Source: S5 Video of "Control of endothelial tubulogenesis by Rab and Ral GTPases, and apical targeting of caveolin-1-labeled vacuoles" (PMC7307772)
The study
The authors grow human umbilical vein endothelial cells in 3D collagen type I gels, where they assemble into tubes with a lumen. They test which small GTPases (Rab, Ral) and caveolin-1 matter for this, using siRNA, inhibitors and fluorescent fusion proteins.

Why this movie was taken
It is one of five real-time movies following pairs of tagged proteins in living cells. Here cells carry adenoviruses expressing sfGFP-caveolin-1 (green; caveolin-1 is a caveolae protein) and mCherry-Rab5A (red; Rab5A is an endocytosis regulator). No siRNA or inhibitor is mentioned. Single panel, both colours overlaid. The caption says cells were seeded in collagen for 24 h; it is unclear whether this is the filmed period. Playback is 8 frames/s; no clock, frame interval or scale bar is given. Large arrows mark areas to watch; small arrows mark what the authors call the developing apical (lumen-facing) membrane surface.

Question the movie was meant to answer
Where in the cells are caveolin-1 and Rab5A found as a lumen develops, and do their distributions match or differ over time?

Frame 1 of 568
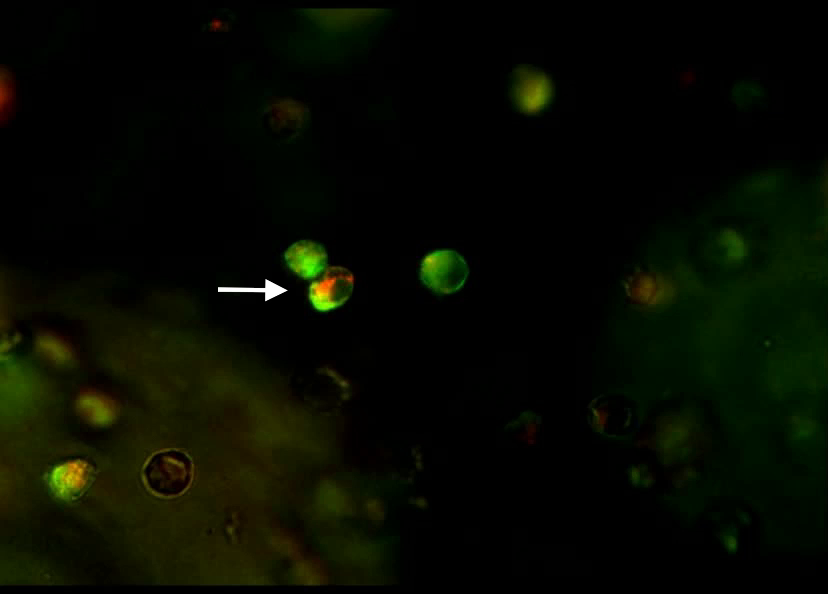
Human endothelial cells suspended in collagen I are at the start of tube assembly: those in focus are still round, with no visible protrusions and no clear shared lumen, as expected soon after seeding. In this type of culture, cells typically grip collagen through integrins, take up fluid and membrane into vacuoles, and deliver these to an apical surface that opens into a lumen, while neighbours join into multicellular tubes. Caveolin-1 shapes caveolae at the plasma membrane and marks vesicles derived from them. Rab5A directs incoming vesicles to fuse with early endosomes. Following both tells us whether the two membrane pools travel together or separate as the apical surface forms.

The arrowed pair already touch, so they could come to share a lumen. In the lower cell the proteins are partly segregated: caveolin-1 is strongest along the outer side away from its partner, while Rab5A gathers deeper inside and toward the partner, with some overlap between them. Both skirt a dark round compartment, which could be the nucleus or an early vacuole. The upper partner is dominated by caveolin-1, and a lone neighbour carries it around its rim, consistent with plasma membrane. Reporter levels differ between cells, probably from uneven viral expression, so location is more informative than brightness.

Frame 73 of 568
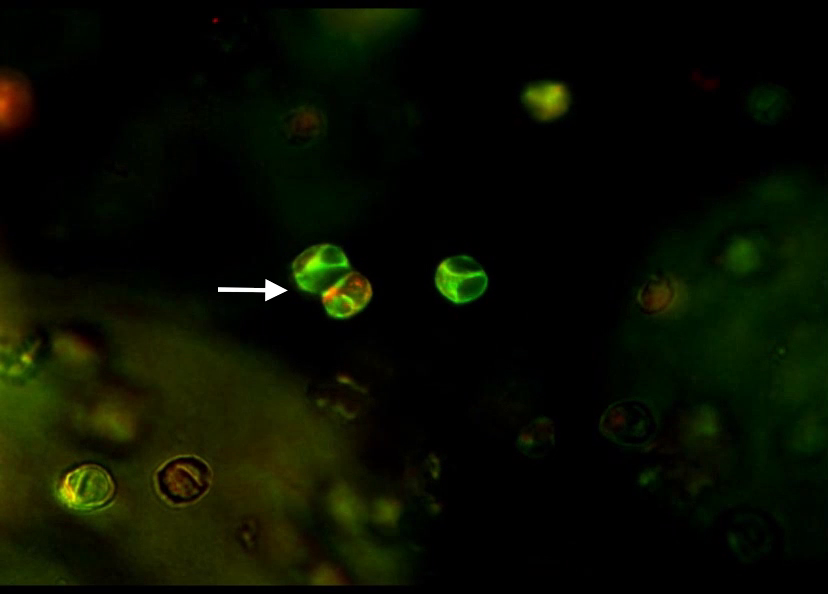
The endothelial cells are filling with large internal compartments, most likely the vacuoles that precede a lumen, as fluid and membrane taken up from outside are pooled. In the upper partner, diffuse caveolin-1 resolves into bright walls around dark spaces, and the cell swells noticeably. The lone neighbour gains first one curved caveolin-1 partition, then a branched one separating several spaces. Because it has no partner, vacuole formation does not seem to need cell contact. Some dark spaces may be nuclei, and a slight focus shift could sharpen the walls, but not explain the progressive subdivision.

Caveolin-1 on these walls suggests that plasma membrane or caveolae-derived vesicles supply them. In the lower partner, a small caveolin-1-lined compartment appears at the outer end, while the Rab5A band breaks into patches near the contact and around the other compartment, probably early endosomes displaced by, or feeding, the vacuoles. The two proteins thus overlap only partly. The partners still look separate, with no shared lumen.

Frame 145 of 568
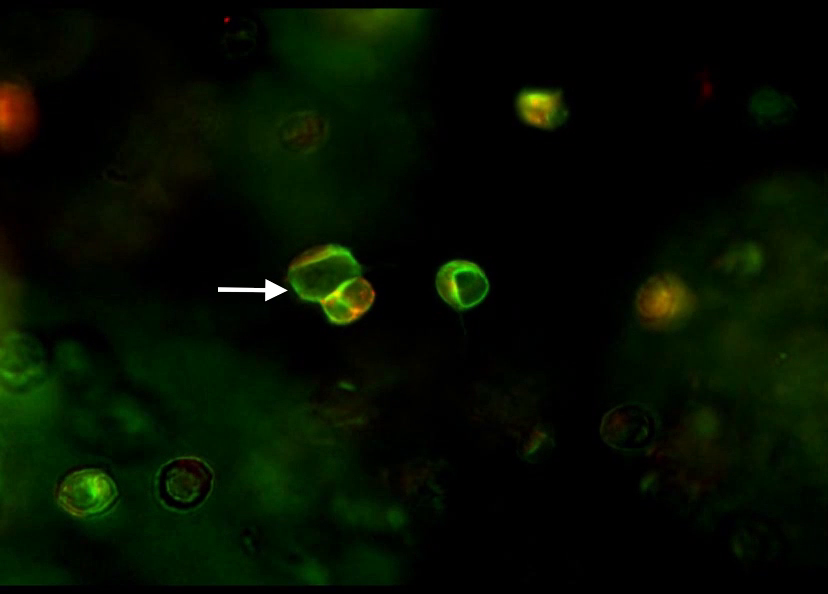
The endothelial cells are consolidating their internal spaces: several small vacuoles give way to one dominant cavity, probably by fusion plus continued fluid uptake. In the upper partner, one compartment expands mostly by frame 105 and its neighbours shrink or disappear, then growth slows. Cytoplasm is left as a thin crescent on the side away from the partner, while the cavity abuts the contact. The lone neighbour follows later, its branched partitions giving way to a single wedge-shaped cavity beside thick cytoplasm, so this step does not need a partner either. Cell rotation could contribute to that change.

Caveolin-1 lines the cavities, supporting a membrane supply related to the plasma membrane. Rab5A instead concentrates in the crescents beside them, overlapping caveolin-1 there, as expected if early endosomes feed the cavity from one side. Rab5A-channel background drops between frames 113 and 121, so intensity comparisons are unreliable, but not this positioning. The lower partner changes less, with mixed signals along its inner wall. A labelled boundary still separates the partners, so no shared lumen is evident.

The hollowing cells also begin to probe the collagen. From about frame 105 the upper partner grows a short spike at the corner facing the lone cell, drawn into a faint thread toward it by frame 145, while the lone cell sends out a thread of its own in another direction.

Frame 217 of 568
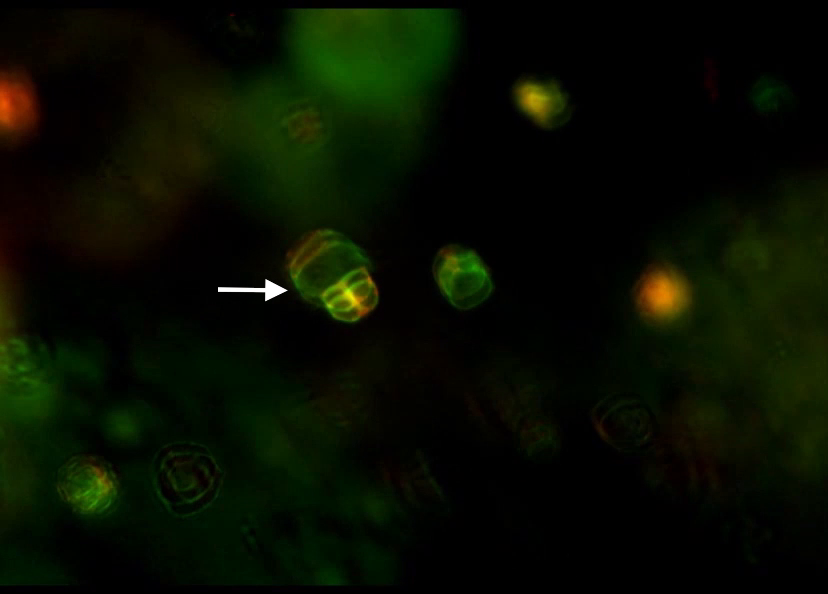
The arrowed partners keep hollowing, each in its own way. The upper partner's cavity deepens by about a quarter, more slowly than in the first rush, with its Rab5A crescent staying opposite the contact, so fluid uptake continues without a change of polarity. The lower partner organises its interior: two compartments become clearly outlined by a shared wall carrying both caveolin-1 and Rab5A, with Rab5A-rich patches persisting toward the outer side. This growing overlap is consistent with early endosomes docking on, or fusing with, the caveolin-1 membrane, though overlay at this resolution cannot prove fusion. One of the two dark spaces could be the nucleus.

In the lone cell, the cavity rounds up by about frame 165, and the Rab5A-bearing cytoplasm then shifts gradually around it; whole-cell rotation or cytoplasmic rearrangement could explain this. Its thread fades by about frame 175. The upper partner's thread lasts longer: its corner is drawn out to a point, and at frame 210 a faint strand still reaches roughly halfway toward the lone cell, so this exploratory contact is kept up rather than brief.

The extra walls in the last frame repeat the cell outlines at one small offset, as when two displaced exposures are merged, so they are not new vacuoles. Signal still separates the partners, with no shared lumen evident.

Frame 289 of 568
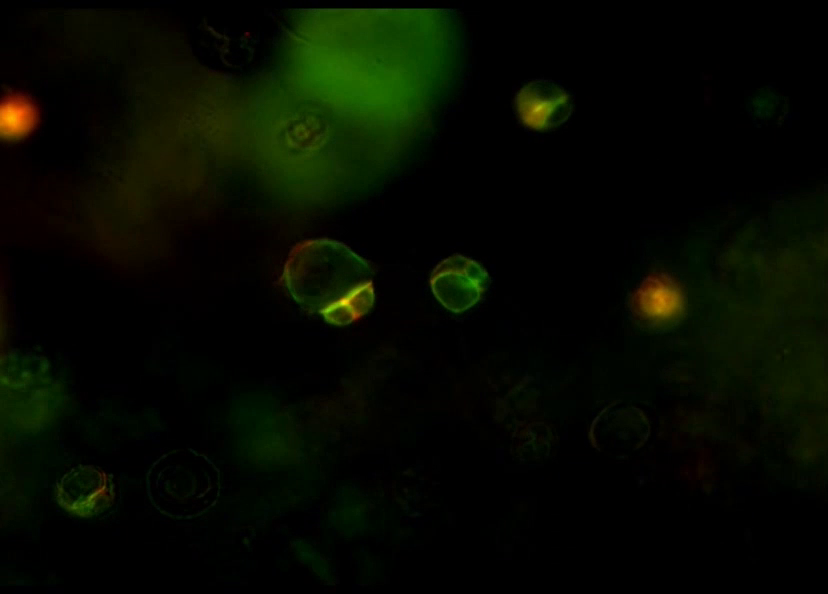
The upper endothelial cell is becoming a thin shell around one dominant cavity, which grows by about a third in section, and the partners are joining along a broader, straighter contact. The lower cell flattens steadily from rounded to a cap, its length rising from about 1.5 to about 2 times its thickness by frame 289. Pressure from the neighbouring cavity, stronger cell-cell adhesion, or both could explain this, though a tilt of the pair might contribute.

Caveolin-1 and Rab5A now overlap most strongly along this contact and the wall between the lower cell's two persistent compartments. Membrane traffic may be concentrating there, but two closely apposed membranes would also look bright. Rab5A remains patchy at the lower cell's outer edge and in the upper cell's thinning crescent, where caveolin-1 is weaker, so the pools still only partly coincide.

The lone cell keeps its main cavity, and from about frame 245 smaller caveolin-1-lined compartments gather to one side, with Rab5A in the cytoplasm between them; new uptake or rotation could bring them into view. A more distant cell shows clearer dark compartments too, either growing vacuoles or better focus. The bright contact remains intact, so no shared lumen is evident.

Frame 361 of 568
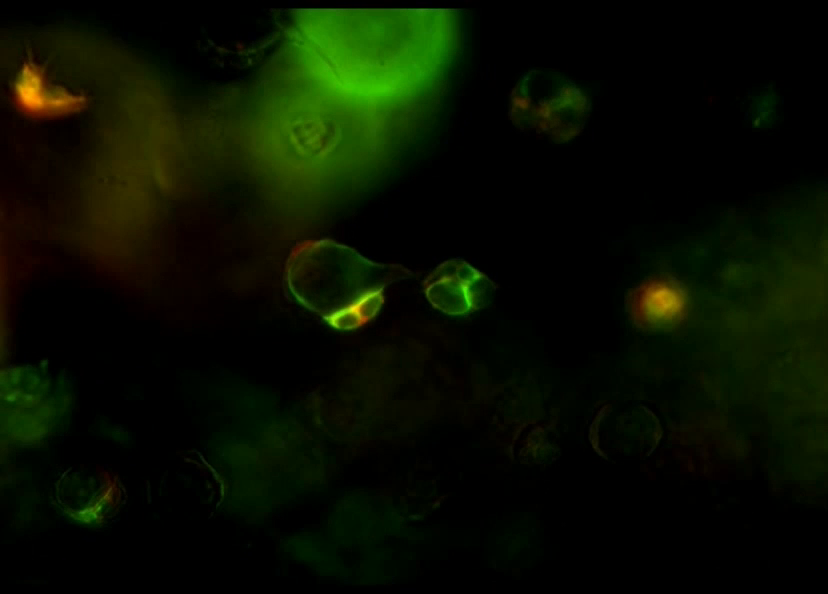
The endothelial cells are moving from hollowing individually to reaching through the collagen. From about frame 304 the upper partner's corner extends into a tapering process toward the lone cell, and its rounded cavity draws into a teardrop behind it. By about frame 338 a faint strand appears to bridge the gap, and the process thickens along this path until its body nearly spans it. Integrin grip and actin-driven extension probably power this, with caveolin-1 and Rab5A only faint inside.

Meanwhile the lone cell subdivides. Several small compartments crowd beside its main cavity by frame 340; from about frame 350 a large one swells on the side away from the pair, drawing that side to a point, and by frame 356 a single strong caveolin-1 partition separates the two large spaces. Fusion among the small vacuoles probably built the second space. The partition carries little Rab5A, so the pools still differ.

Farther off, a round cell spreads quickly after frame 313 into a spiky crescent, and another swells around several compartments, so protrusion and vacuole growth proceed in parallel.

In the pair, Rab5A remains in the upper cell's outer crescent, opposite the contact, where both proteins still overlap. The partners' boundary persists: no shared lumen is evident.

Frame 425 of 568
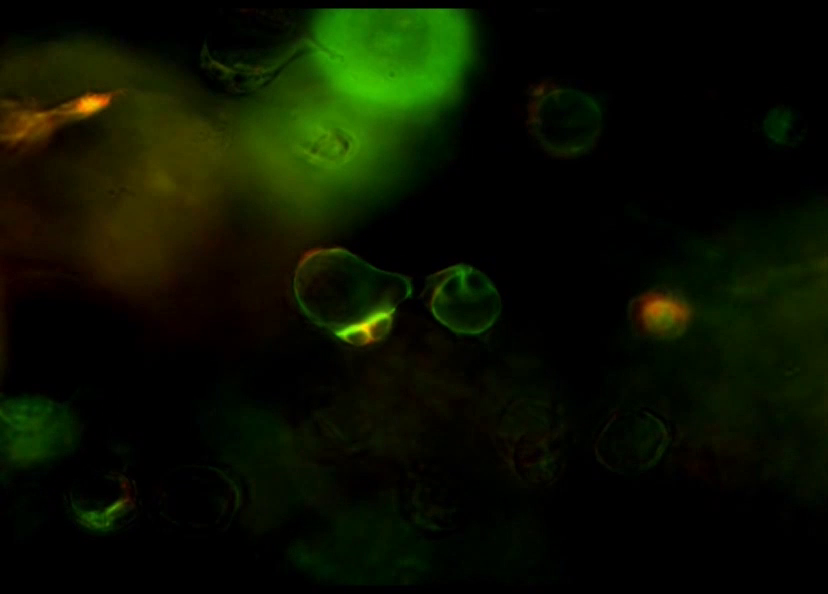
Two endothelial cells are merging vacuoles into larger cavities, while the upper partner's lumen space pushes into its process. In the lone cell, the strong caveolin-1 partition opens by about frame 380 and its two large spaces join along one side by about frame 395. A short fold remains at the edge, flanked by two small dark compartments, so the merging is incomplete. Vacuole fusion best explains this, with the fold as leftover partition, though rotation could add to it. The distant vacuolated cell also ends with one round cavity rimmed by caveolin-1, with Rab5A patches at one side, the same arrangement seen in the upper partner.

The upper partner's thin process shortens from about frame 375 into a blunt, caveolin-1-edged nub as the cavity extends into its base, so the extension is partly retracted or hollowed out. The lone cell points toward it, and faint strands approach across the gap around frame 412, but a narrow gap still separates the two cells.

The spiky cell compacts, then abruptly stretches by frame 425, suggesting active motility. In the pair, both proteins remain strong along the contact, with no shared lumen evident.

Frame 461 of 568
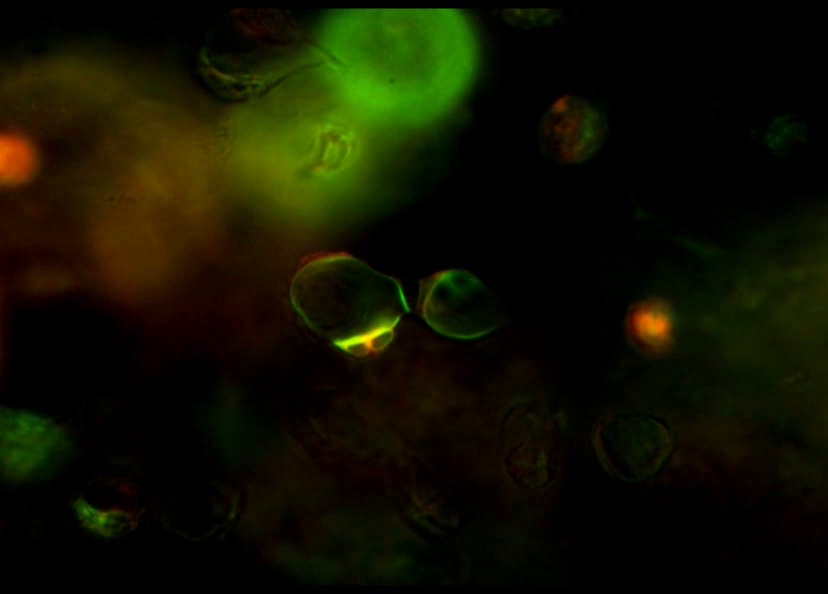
The upper partner and the lone cell are forming facing surfaces across the collagen gap. By about frame 440 the upper partner's nub has flattened into a straight edge strong in caveolin-1, with little Rab5A. By frame 461 the lone cell has a flatter side opposite it, where a thin outer edge and the cavity wall just inside both carry Rab5A about as strongly as caveolin-1; the cell tapers on its far side, where the wall grows faint. Mutual sensing or tension through the collagen could explain this, but a thin gap still separates them.

The lone cell's two small compartments persist beside its main cavity, on either side of the fold, so its vacuoles have not fully merged.

Elsewhere, the stretched motile cell abruptly retracts between frames 431 and 443, passing through a two-lobed form before becoming a compact, Rab5A-rich ball. Lost adhesion, preparation for division or early death are all possible. The distant cell's clear cavity gives way within a few frames, at about frame 441, to mottled, Rab5A-rich contents, through collapse or rotation of its cytoplasm into view.

In the pair, both proteins still mark the intact contact and Rab5A stays in the outer crescent: no shared lumen is evident.

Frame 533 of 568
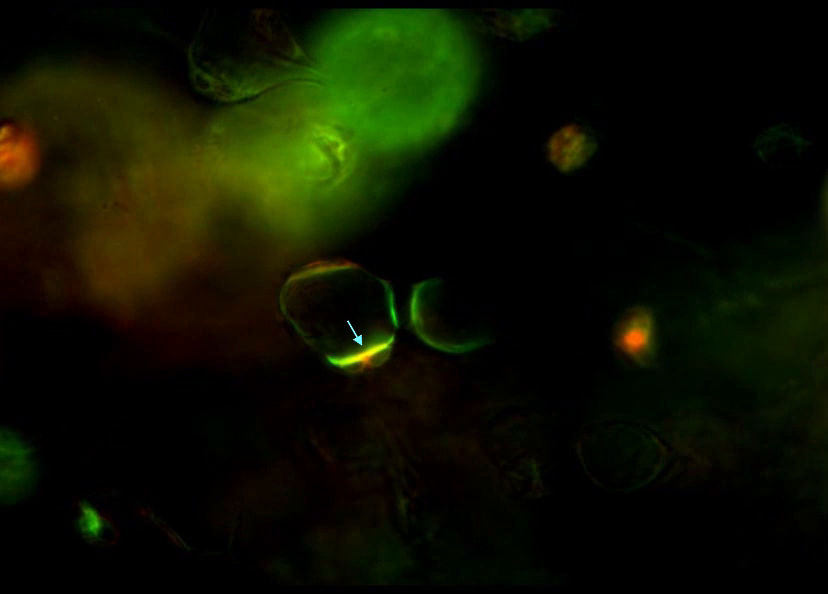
The paired cells keep a polarised membrane around their large cavity. The small arrow appearing at frame 474 marks the wall I had treated as the partners' contact. If it marks developing apical membrane, that wall probably faces a lumen, so "no shared lumen evident" does not mean no lumen; whether both cells share it remains open. Caveolin-1 forms a continuous line there and Rab5A peaks at the same place, while a Rab5A-rich patch sits just beneath in the lower cap, which thins further after about frame 510 as its compartments become less distinct. The opposite crescent shows clearer layering, with caveolin-1 toward the cavity and Rab5A outside. Early endosomes may deliver to or retrieve from this surface. The thin wall away from the lone cell slowly loses caveolin-1.

In the lone cell, the far wall fades first. One of its two small compartments is lost by about frame 480 and the other by about frame 500, leaving a caveolin-1 crescent facing the pair. Its outer edge and cavity wall close up into one line by about frame 510, as if the cavity pressed the cytoplasm there thin, and this side becomes dominated by caveolin-1. Polarised redistribution, wall rupture or tilt out of focus could explain the one-sided signal. The gap persists.

The distant mottled cell shrinks steadily, making cavity collapse likelier than rotation; it may be regressing or dying.

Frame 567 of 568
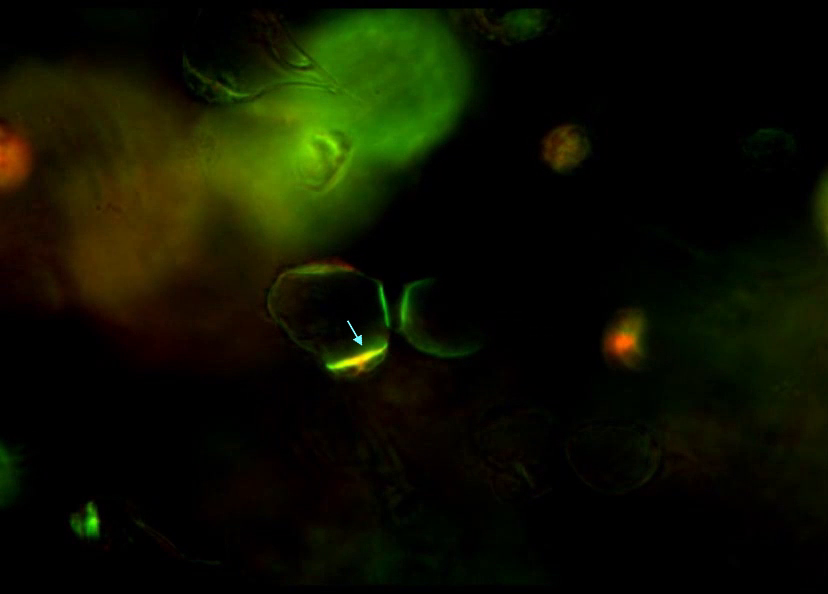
The endothelial pair ends the movie holding its polarised state: the arrowed developing apical surface keeps a continuous caveolin-1 line with strong Rab5A overlap and Rab5A-rich material just beneath. On the opposite side, Rab5A still lies outside caveolin-1. The straight wall facing the lone cell carries mainly caveolin-1, so overlap is regional. Rab5A probably marks where early endosomes exchange membrane with the lumen-facing surface, while caveolin-1 also occupies walls with little such traffic.

The upper partner's thin wall away from the lone cell changes most. It turns from smooth to wavy from about frame 556, and its caveolin-1 signal, already falling, weakens further. Lower cavity pressure, local cortical remodelling or a focus shift could explain this; the cavity shows no clear shrinkage.

The lone cell's caveolin-1 crescent keeps its curvature and its far wall stays faint, making wall rupture less likely than polarisation or tilt. The gap stays constant, so the two cavities have not visibly joined.

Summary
Endothelial cells in collagen hollow out by pooling fluid and membrane into vacuoles, probably through uptake and fusion, and caveolin-1 lines the walls. At frame 1 the cells are round, and the arrowed pair already touch. By frame 73 internal compartments fill the upper partner and a lone neighbour; by about frame 145 each has one dominant cavity. The upper partner's cavity then keeps growing, to nearly four times its frame-145 section by the end, while the lower partner flattens from about frame 240 into a cap that is thinnest by frame 533.

From about frame 105 the upper partner points a spike, then a thin thread, toward the lone cell. From about frame 304 this becomes a tapering process that a faint strand appears to carry across the gap by frame 338. It shortens as the cavity enters its base, and by about frame 440 a straight edge faces the lone cell across a gap. From frame 474 an arrow identifies the wall between the partners as developing apical membrane, and this wall keeps both proteins to frame 567. The pair's large cavity is therefore probably a developing lumen, but whether both cells share it is unclear. No lasting connection to the lone cell forms, whereas in the companion movie S1 the wall between two neighbours disappears and their cavities join.

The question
The movie answers partly: the distributions overlap regionally but are not the same. Caveolin-1 forms continuous lines on cavity walls and cell edges; Rab5A is patchier, concentrated in the cytoplasm beside them. At frame 1 they are partly segregated in the lower partner. By frame 145 Rab5A occupies crescents beside caveolin-1-lined cavities. From frame 289, and clearly at 461 and 567, both are strong along the wall later arrowed as apical, with Rab5A-rich material beneath. The upper partner's wall facing the lone cell carries mainly caveolin-1. Overlay cannot show that both share the same vesicles or membrane, the apical line is near the brightness limit, and only one pair is followed closely, with several merged double exposures and no controls.

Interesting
1. The upper partner and lone cell develop facing caveolin-1-rich walls across a persistent gap (frames 461–567). The upper partner's wall has little Rab5A throughout, but the lone cell's facing side carries as much Rab5A as caveolin-1 at frame 461 and becomes caveolin-1-dominated by frame 533, after its outer edge and cavity wall close up. This could reflect mutual sensing or tension through collagen. The arrangement is clear, the cause uncertain. Imaging collagen fibres while laser-cutting the gap would test tension.

2. The lone cell hollows without a visible partner, but not in one step: a single cavity at about frame 165 gains small side compartments from about frame 245, is split by a strong partition at frame 356, largely merges by frame 395, and keeps one or two small compartments until about frame 500. Vacuole formation may be cell-autonomous, with a stable single cavity harder to reach. I am fairly confident about hollowing, less about the return of partitions, because rotation could mimic it. Three-dimensional imaging of isolated cells with a fluid-uptake tracer would separate these.

3. Caveolin-1 weakens by about a third in the upper partner's thin wall away from the lone cell, from about frame 495 to 567, while staying strong at the apical wall. In other cells, raised membrane tension disperses caveolin-1 from caveolae [PMC5552771], so stretch by the growing cavity could contribute; the waviness from about frame 556 argues against high tension then, and focus could explain the loss. Confidence is low. A membrane-tension probe and electron microscopy of caveolae, with osmotic changes, would test this.

